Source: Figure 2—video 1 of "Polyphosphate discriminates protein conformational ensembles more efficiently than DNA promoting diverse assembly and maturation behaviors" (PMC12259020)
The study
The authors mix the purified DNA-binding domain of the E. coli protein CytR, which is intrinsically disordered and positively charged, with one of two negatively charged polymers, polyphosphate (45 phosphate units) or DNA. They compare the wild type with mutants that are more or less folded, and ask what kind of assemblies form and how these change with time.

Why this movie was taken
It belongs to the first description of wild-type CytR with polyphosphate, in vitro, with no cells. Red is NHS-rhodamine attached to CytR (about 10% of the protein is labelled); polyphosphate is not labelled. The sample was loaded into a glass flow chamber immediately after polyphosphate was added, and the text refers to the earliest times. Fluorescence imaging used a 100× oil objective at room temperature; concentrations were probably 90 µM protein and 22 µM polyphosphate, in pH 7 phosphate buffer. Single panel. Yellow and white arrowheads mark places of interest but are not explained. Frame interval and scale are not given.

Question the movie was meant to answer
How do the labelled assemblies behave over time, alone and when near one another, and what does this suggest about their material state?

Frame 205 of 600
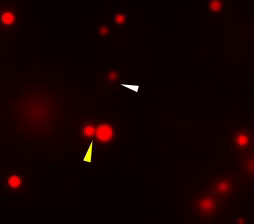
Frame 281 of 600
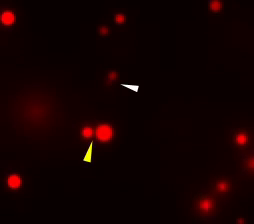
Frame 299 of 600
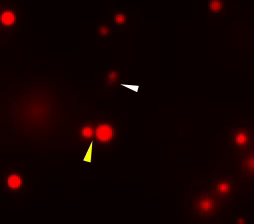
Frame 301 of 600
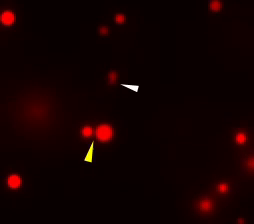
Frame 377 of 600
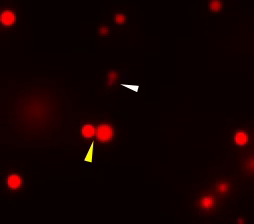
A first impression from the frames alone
The same pair at nearly the same spacing first fails to join, then bridges only after the smaller body has stopped moving. Seen: around frames 188-239 the smaller, still mobile body sits about as close to its large neighbour, centre to centre, as it does around frames 400-450. In the first encounter a dimmer gap persists and the body backs away. In the second, after it comes to rest near frame 335 and widens, a bright bridge forms. Inference: lateral proximity alone does not determine joining. Reaching the same height, spreading on the glass, or slowly changing its surface may be what permits contact. Established: droplets can resist merging through surface charge or a draining film, and a substrate can bring them to a common height. A surface-gated merger would matter because it would make the movie a poor measure of fusion in solution. The simplest alternative is that the two were at different heights during the first approach.

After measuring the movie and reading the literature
Droplets bridge only after settling and spreading
A small protein droplet sat beside a larger one without joining, then stopped moving and widened to about twice its apparent area, and that widening, not a closer approach, closed the gap between them.

The cause, contact with the glass, is not tested by these movies: there is no depth information, no coated-glass control, and every bright body is clipped. What follows is what can be seen.

The first reader was right that this one pair sits equally close twice and bridges only the second time. At matched centre distance (15.2-15.6 px) the darkest point of the gap averages 155 in the first encounter and 245 later. But it was not a failed collision. The outlines were still 1.5-1.9 px apart.

The small droplet then stops near frame 326-341 and its radius grows from 5.4 to 8.0 px, while its neighbour barely changes. Its edge sharpens by frame 341 and stays constant while the radius grows another 2.1 px, so this is more than coming into focus, although clipping may exaggerate it. Until about frame 460 the bridge is what two overlapping blurred discs would give; afterwards the neck is wider than overlap predicts (12.8 against 10.3 px at frame 560). A clean unjoined pair in the other movie fits the overlap model. A second control, with a third body beside it, did not, and the joined control was saturated. A real join is therefore probable, not proved.

Stopping and widening is general among the bodies I tracked: 4 of 4 here, three with no joining neighbour, at different times in one field. That argues against ageing. The simplest account is that droplets settle, stick to cleaned glass and spread.

The only other movie, of the DM mutant, has one comparable event. A mobile droplet overlaps both neighbours in projection without staying joined, then stops and joins one. Unlike the main pair, it also jumped about 7 px toward its partner. Lasting joins thus followed arrest in 2 of 2 events, too few for a rule. One landed pair with a 2.6 px gap never joined, and another is ambiguous.

The paper presents these clips as coalescence and 'de-coalescence' showing liquid character, and I found no mention of landing or spreading. Its DM 'fission' step seems to start from blurred, overlapping bodies, so different heights are a live alternative. Its FRAP at early times supports fluidity independently.

Wetting of slides and its distortion of fusion measurements are already established (PMC10586374; PMC11145189). What is added is a measured order of events in one more system. Surface charge or a draining film is not needed for the main pair. Stacks, or the same sample on passivated glass, would decide.

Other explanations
1. Height or focus difference alone, no spreading (about 15% as full account; likely a contributor). For: blurred edges before arrest; in video 2 an edge sharpens 15 to 5.2 px. Against: radius keeps growing at constant edge width.
2. Surface charge or draining film resists merging (about 5% for the main pair, about 20% for the video 2 overlaps). For: condensates can carry interface charge (PMC11053090). Against: no projected contact in the main first encounter.
3. Ageing (about 5%). For: the paper reports loss of WT FRAP recovery by 30 min (Fig. 3). Against: four bodies in one field change at frames 189-345.
4. Overlap of images only, never a join (about 12% by frame 600). For: fits to about frame 460. Against: later excess neck, with a passing clean control. A control with a third body nearby failed (observed 229, predicted 161), and the joined positive control was uninformative because it saturates.
5. Encoding or bleaching (under 3%): other fixed bodies only dim.
Rivals overlap.

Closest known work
PMC10586374 (opened, passages), nearest: low surface tension makes condensates adhere to and wet slides; pinning of sessile droplets biases surface tension from fusion; BSA droplets lowered onto PEG-silane wet and became immobile, while on PEGDA hydrogel fusion ran freely. Same: arrest, wetting and distorted fusion readings. Differs: there wetting hinders fusion; here it closes the gap. Left as new: the measured order arrest, spreading, bridging in this system.
PMC11145189 (opened, passages): wetting of glass as an artefact; immobilised condensates stay smaller, probably from less coalescence. Same issue, opposite sign.
PMC11053090 (opened, passages): charged interfaces may stabilise against fusion; a rival.
PMC8514506 (not opened; opening seen): fusion dynamics of condensates with optically trapped beads used for material properties.
No search (21-23, 27-29, 34) returned a paper timing joining to landing.

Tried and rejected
Fitted disk radius before landing hit its bound; outline radii used instead. The first circle-based superposition disagreed with the profile version (which showed no clear late excess because its centre shifts with the bridge); rerun with controls. I withdraw my earlier statement that two landed video 2 bodies about 1 px apart stay unjoined: the gap depends on method (1.2 vs 5-6 px). Peak detection on the white-arrow pair failed, so it is not counted. Whole-cluster halo count uninformative. No frame interval or scale, so no rates.

